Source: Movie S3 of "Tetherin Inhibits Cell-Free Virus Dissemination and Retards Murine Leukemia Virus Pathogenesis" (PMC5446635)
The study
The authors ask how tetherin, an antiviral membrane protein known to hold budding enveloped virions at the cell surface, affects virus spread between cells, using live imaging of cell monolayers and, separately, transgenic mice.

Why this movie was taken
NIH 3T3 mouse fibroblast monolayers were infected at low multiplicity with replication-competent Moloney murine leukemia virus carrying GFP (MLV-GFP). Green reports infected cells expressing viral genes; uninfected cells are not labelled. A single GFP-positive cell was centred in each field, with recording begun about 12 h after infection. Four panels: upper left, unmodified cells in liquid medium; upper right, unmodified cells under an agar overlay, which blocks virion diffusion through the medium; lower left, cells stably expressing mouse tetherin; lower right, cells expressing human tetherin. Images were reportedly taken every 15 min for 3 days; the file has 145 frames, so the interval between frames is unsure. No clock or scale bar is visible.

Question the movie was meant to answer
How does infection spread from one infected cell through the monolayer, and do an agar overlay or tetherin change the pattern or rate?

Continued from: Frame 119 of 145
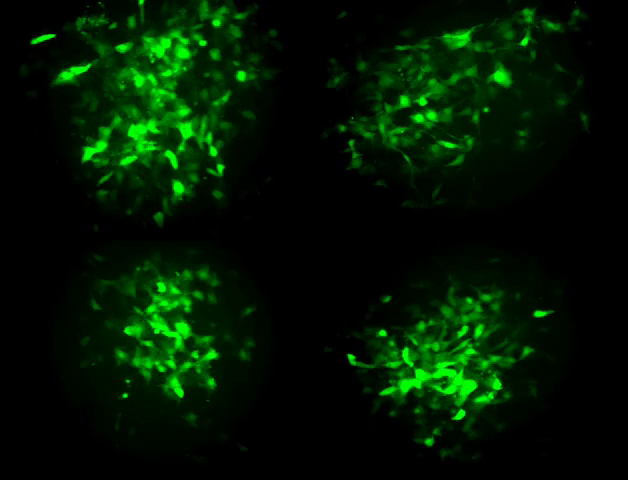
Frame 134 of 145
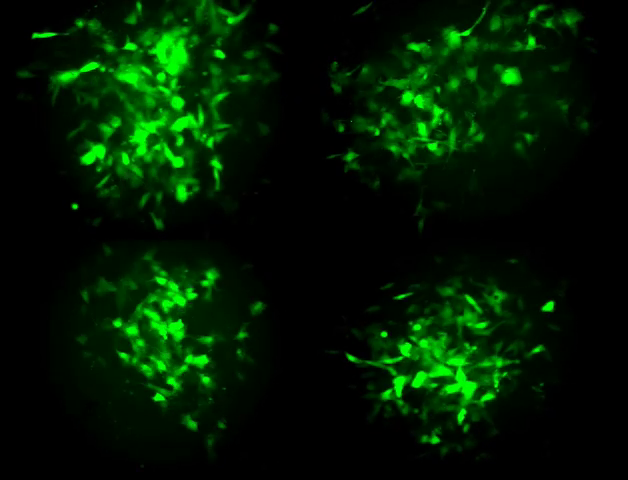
Infected fibroblasts keep raising GFP expression and rearranging, and the tetherin clusters still grow locally. Around human tetherin, the broad joined patches resolve into smaller, separately outlined cells, so overlap now looks more likely than the Env-driven fusion I left open. The outward-crawling cell shortens and barely advances.

In the mouse-tetherin field, a dim cell at the lower margin strengthens while others appear beside it, extending the cluster modestly. This fits delayed proviral expression after short-range transfer, though migration could contribute, and it shows that spread hasn't stopped.

In liquid medium, upper central cells merge into an intense patch, probably through rising expression and crowding. A small, round GFP-filled body appears near the lower flank and then moves quickly outward without protrusions, probably a detached cell or apoptotic body rather than a new infection.

Under agar, one cell draws out a long process, and the sparse flank gains only a little GFP.

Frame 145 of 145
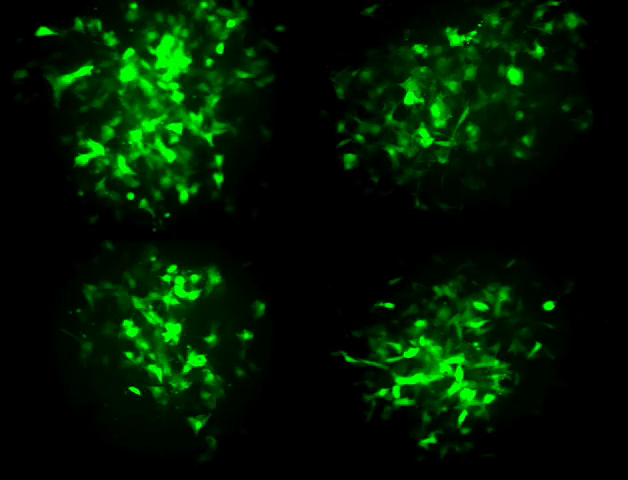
At the end, infection persists in all four monolayers, but this interval shows mainly turnover and movement of infected cells: the area of strong GFP changes by only about 2% in every field. That may mean few new infections are reaching full expression, though the edge of the lit field could hide growth farther out. In liquid medium, a fibroblast at the lower edge turns ragged and breaks into GFP-filled beads within a few frames, probably by apoptosis. The earlier drifting round body disappears almost at once, supporting a detached cell or debris. A two-lobed cell on one flank resolves into two compact bodies, perhaps daughters or separating neighbours.

Under agar, the long cellular process becomes beaded and then fragments beside its irregular cell body, so it is collapsing, possibly in a dying cell. One mouse-tetherin cell crawls outward from the lower margin, carrying infection without virus transfer. Human-tetherin cells elongate and pack together with little outward advance.

Overall, neither agar nor either tetherin stopped the rise in infected cells, which fits local, probably contact-assisted transfer. Agar ends with about as much infected area as human tetherin. The mouse-tetherin cluster is smallest, but it grew in proportion much as the others did, so a late start explains it as well as slowing; one founder per condition cannot decide or exclude inoculum effects.

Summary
MLV-GFP spreads through a fibroblast monolayer by two linked processes: infected cells divide and pass on the provirus, and their virions infect neighbours, which light up only after reverse transcription, mitosis, integration and expression. Founder-lineage cells divide again about 22 to 28 frames after they arise (liquid medium and agar). That would be implausibly fast at 15 min per frame, so frames are probably about 30 min apart and the movie covers about 72 h, matching the reported 3 days and starting about 12 h after infection.

One founder per field glows at frame 1. By frame 26 (about 12.5 h into recording), founder lineages have divided or dispersed, and dim cells, probably new infections, have appeared. Small groups follow by frame 38 (18.5 h). By frame 58 (28.5 h) strong GFP covers five to ten times the area it did at frame 40, faster than division alone would readily explain. By frame 76 (37.5 h) all fields hold many infected cells, with liquid medium the most extensive. Growth then slows everywhere and is nearly flat over the last 11 frames, while some cells divide, migrate or fragment.

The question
The movie answers this partly. Infection expands mainly locally: new GFP-positive cells appear in and around existing groups (frames 26, 38, 58 and 76), with outliers in liquid medium. Neither agar nor either tetherin prevents this, so free diffusion is probably not required and tethered virions may still pass at cell contacts, though virions and transfer itself are invisible here. Other work agrees for viscous medium: 1% methyl cellulose blocked cell-free MLV but not spread between co-cultured cells, NIH 3T3 among the targets [PMC2709449]. For tetherin the outcome isn't given in advance, since it impaired cell-to-cell HIV transmission in one study [PMC2887479].

Liquid medium ends with the most infected area. Agar starts sparse and lopsided, perhaps seeded by a second, distant infected cell, but grows fastest in proportion after frame 76 and ends level with human tetherin. The mouse-tetherin cluster is smallest, yet its early proportional growth matches the others, so it may simply have started later. In the paper's companion MLV movie the mouse-tetherin field ends as extensive as liquid medium, and human tetherin and agar have the least strong GFP, so the ranking is not reproducible. One founder per condition, division and late-expressing inoculum prevent a comparison of rates.

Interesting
1. Some strongly GFP-positive fibroblasts fragment in all four conditions (human tetherin, frames 36–37 and near 88; liquid medium, near 86, 102–107, 111 and 145; agar, a process near 97–103 and another near 143; mouse tetherin, beads near 95), although MLV usually spares its host. This is probably apoptosis and is not specific to tetherin; its cause is unknown. Caspase reporters, with uninfected and GFP-only controls under identical illumination, would separate infection from light stress or crowding.

2. Infected cells crawl and divide, as in the agar founder lineage by frame 26, and could carry infection to new neighbourhoods. The movement is clear, but its contribution to spread is a guess. Nuclear tracking with lineage tracing, plus an entry or reverse-transcriptase inhibitor added after the founder lights up, would measure spread without new infection.

3. Neighbouring infected cells differ greatly in GFP brightness, even late (frame 145). Infection age, integration site or provirus number could explain this; cell thickness and focus contribute. I am confident of the variation, not its cause. Single-cell tracking with a constitutive second fluorophore, then provirus copy-number and integration-site analysis, would test it.

